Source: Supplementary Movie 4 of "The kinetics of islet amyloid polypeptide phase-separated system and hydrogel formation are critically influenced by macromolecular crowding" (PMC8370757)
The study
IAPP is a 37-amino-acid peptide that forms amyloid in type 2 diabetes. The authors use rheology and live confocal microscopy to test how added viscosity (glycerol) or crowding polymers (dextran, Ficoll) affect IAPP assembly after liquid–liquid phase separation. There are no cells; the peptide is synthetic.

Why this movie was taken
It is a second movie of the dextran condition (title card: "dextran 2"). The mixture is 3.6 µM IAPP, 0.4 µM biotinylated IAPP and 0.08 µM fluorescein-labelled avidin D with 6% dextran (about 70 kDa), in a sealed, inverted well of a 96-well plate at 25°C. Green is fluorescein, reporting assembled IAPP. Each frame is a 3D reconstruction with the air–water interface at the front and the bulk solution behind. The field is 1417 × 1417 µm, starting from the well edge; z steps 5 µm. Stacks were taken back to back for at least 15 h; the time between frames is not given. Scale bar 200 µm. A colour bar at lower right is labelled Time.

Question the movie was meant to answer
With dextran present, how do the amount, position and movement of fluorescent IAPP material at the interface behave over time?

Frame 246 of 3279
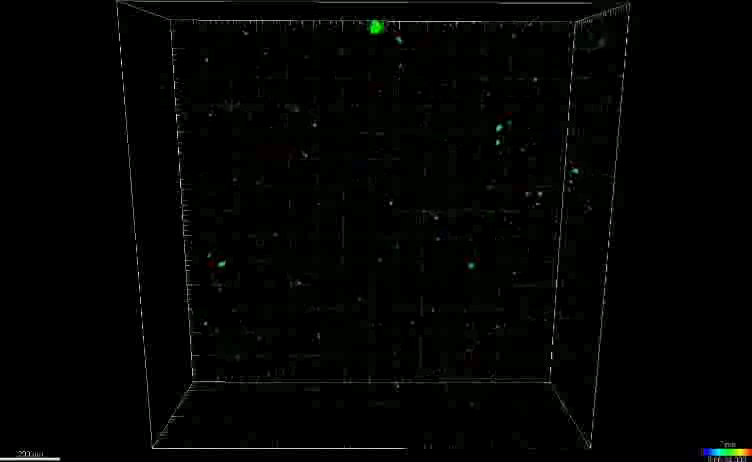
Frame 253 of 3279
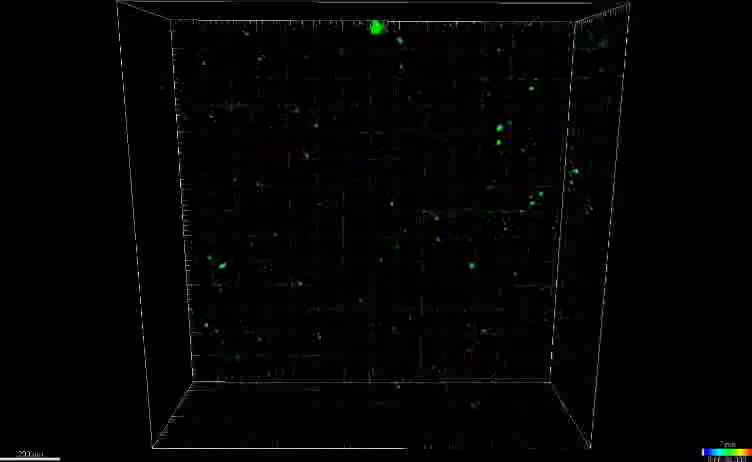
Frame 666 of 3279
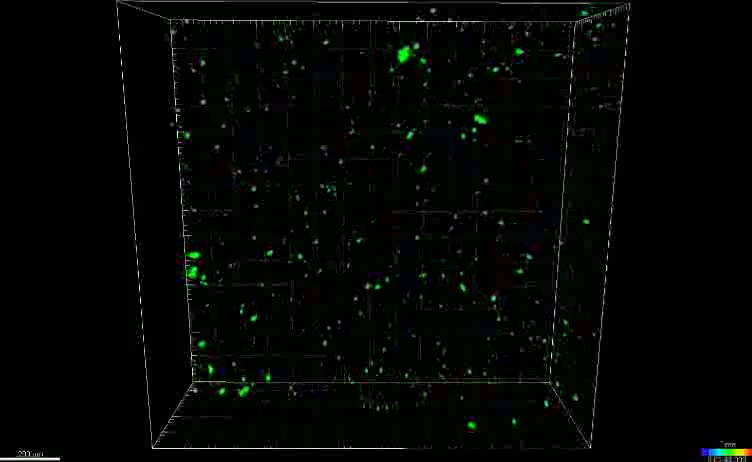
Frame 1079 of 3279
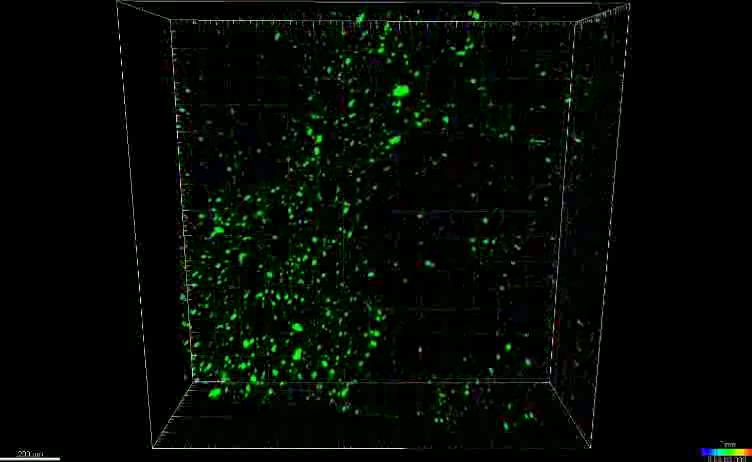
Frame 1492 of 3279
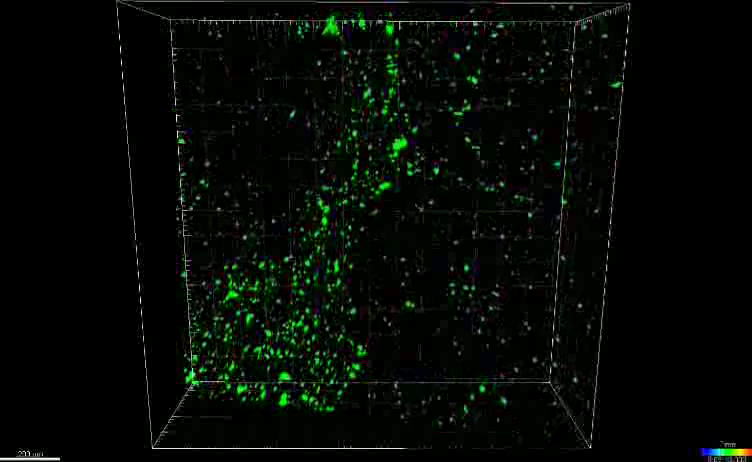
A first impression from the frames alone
Distant IAPP bodies switch from sideways convergence to downward motion at about the same time. Seen: the left pair travels steadily rightward at almost constant height until about frame 940, then by 1033 it has nearly stopped moving right and is going down. The largest clump, hundreds of micrometres away, stays almost parked from about 753 to 940 and also starts down between 940 and 1033. The elongated body turns from mostly leftward to downward over the same period. Inference: near-simultaneous redirection of separated bodies fits a field-wide change in interfacial or bulk flow better than local capillary contacts or sequential capture. Possible triggers are a surface-tension imbalance as peptide adsorbs, a meniscus or contact-line shift, or a thermal or mechanical disturbance. The background predicts no such event, and the cause is not shown.

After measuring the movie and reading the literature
Drifting amyloid particles turn together, already reported
In one recording, amyloid particles at a liquid surface first crowd together sideways and then, over roughly half an hour or more, most followed particles swing into a shared downward drift, an episode the authors already report and blame on gelling outside the view.

What cannot be tested comes first: nothing in these files shows what lies outside the field, or records temperature, surface tension or stage position, so the cause of the turn is inference.

The turn itself is real. The first reader saw separated IAPP bodies at the air-water interface change from sideways to downward motion at about the same time. All four tracked objects do so. The left pair runs rightward, fastest near frame 860, and moves almost straight down by 1020; the elongated body begins to descend near 835, though it keeps some leftward motion; the largest clump turns near 895. The clump was not parked: it sank, rose slightly, then descended. The turns are smooth and spread over about 100 frames, so 'about the same time' holds only loosely.

The wider field agrees in part. Of 69 tracks present before and after, 56 gain downward velocity and 4 lose it. The field first converges, strongest near frame 883; contraction then roughly halves while direction coherence rises from 0.28 to 0.89 by frame 1003. Against a uniform turn, one interior box loses downward velocity, the right side was already descending and changes little, and some regions turned early. Velocities at fixed positions change, so this is not a steady flow around a bend, and the unequal changes exclude a stage shift.

None of the 3 other movies shows comparable speeds at the same times, assuming 15 h each, although the other dextran movie has few tracks; slower coherent drift does occur with glycerol and Ficoll.

The reader's large-scale unsteady flow is thus supported; the suggested triggers are untested. Compression by gelation outside the view, the authors' account, fits and I give it 0.5; a surface-tension or meniscus change remains possible.

The source paper already covers the episode. It cites this movie for compaction from outside the field, says coordinated movement of the whole system can occur late, and plots a speed bump. Figure 3A replicate 3 is this movie turned by 180 degrees; its 5 h panel resembles frames 943-991, which places the turn within the bump. My tracks look like the Figure 3B panel labelled replicate 1, bend included, a visual match only. My raw speed, not the mean-subtracted speed, follows the published curve.

What is left is the order of events, convergence then shared drift, in one replicate: a modest descriptive addition.

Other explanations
All untested as causes unless stated.
Stage or whole-field shift, below 0.03: opposed motions before the turn and unequal changes (4 of 69 tracks lose downward velocity).
Depth motion seen in perspective, below 0.05: the clump travels about 95 px one way; depth would displace radially and little (geometry is inference).
Bodies rounding a bend in a steady flow, about 0.05: fixed-box velocities change, though the stagger between bodies partly reflects position.
Marangoni, meniscus or contact-line change, about 0.25: would also give convergent, unsteady flow. PMC4989184: IAPP lowers surface tension, and a plateau by up to 2 h at 4 µM is quoted, earlier than this turn, but without dextran.
Thermal or mechanical disturbance, about 0.1: convergence builds from about frame 570 and the turn is smooth, unlike a knock; slow temperature change not excluded.
Local capillary capture of separate bodies, about 0.03: does not explain coherence 0.89 over 144 tracks.

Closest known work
Nearest: PMC8370757 (source, opened): same recording; compaction, coordinated whole-system movement, speed bump and apparently the tracks. Left as new: only the explicit order, convergence then shared drift, with turning times, in 1 movie.
PMC4989184 (opened, passages): IAPP lowers surface tension and gels at the air-water interface; no particle turn in the passages read.
PMC10355138 (opened, passages): colloidal gel syneresis with a moving gel edge; same idea of a contracting network carrying material, but bulk heat-triggered colloids and no interfacial turn.
PMC9299832 (search result only, not opened): syneresis of supramolecular hydrogels.
The group's earlier IAPP phase-separation paper (their ref 29) was not found, so overlap with it is unchecked.

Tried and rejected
Stage shift. Steady streamlines. A linear front in x or y; a curved or patchy spread is not excluded, since right-side bins peak near 952-956 and left and centre-left bins near 985-1033. Splice or encoder jump as cause. Exactly 15 h for the movie: puts the speed plateau at about 3.3-4 h, earlier than the published bump; the Fig 3A match gives a slower clock. Clock time from the colour bar: label illegible. First run over the other movies failed with a script error and was repeated.

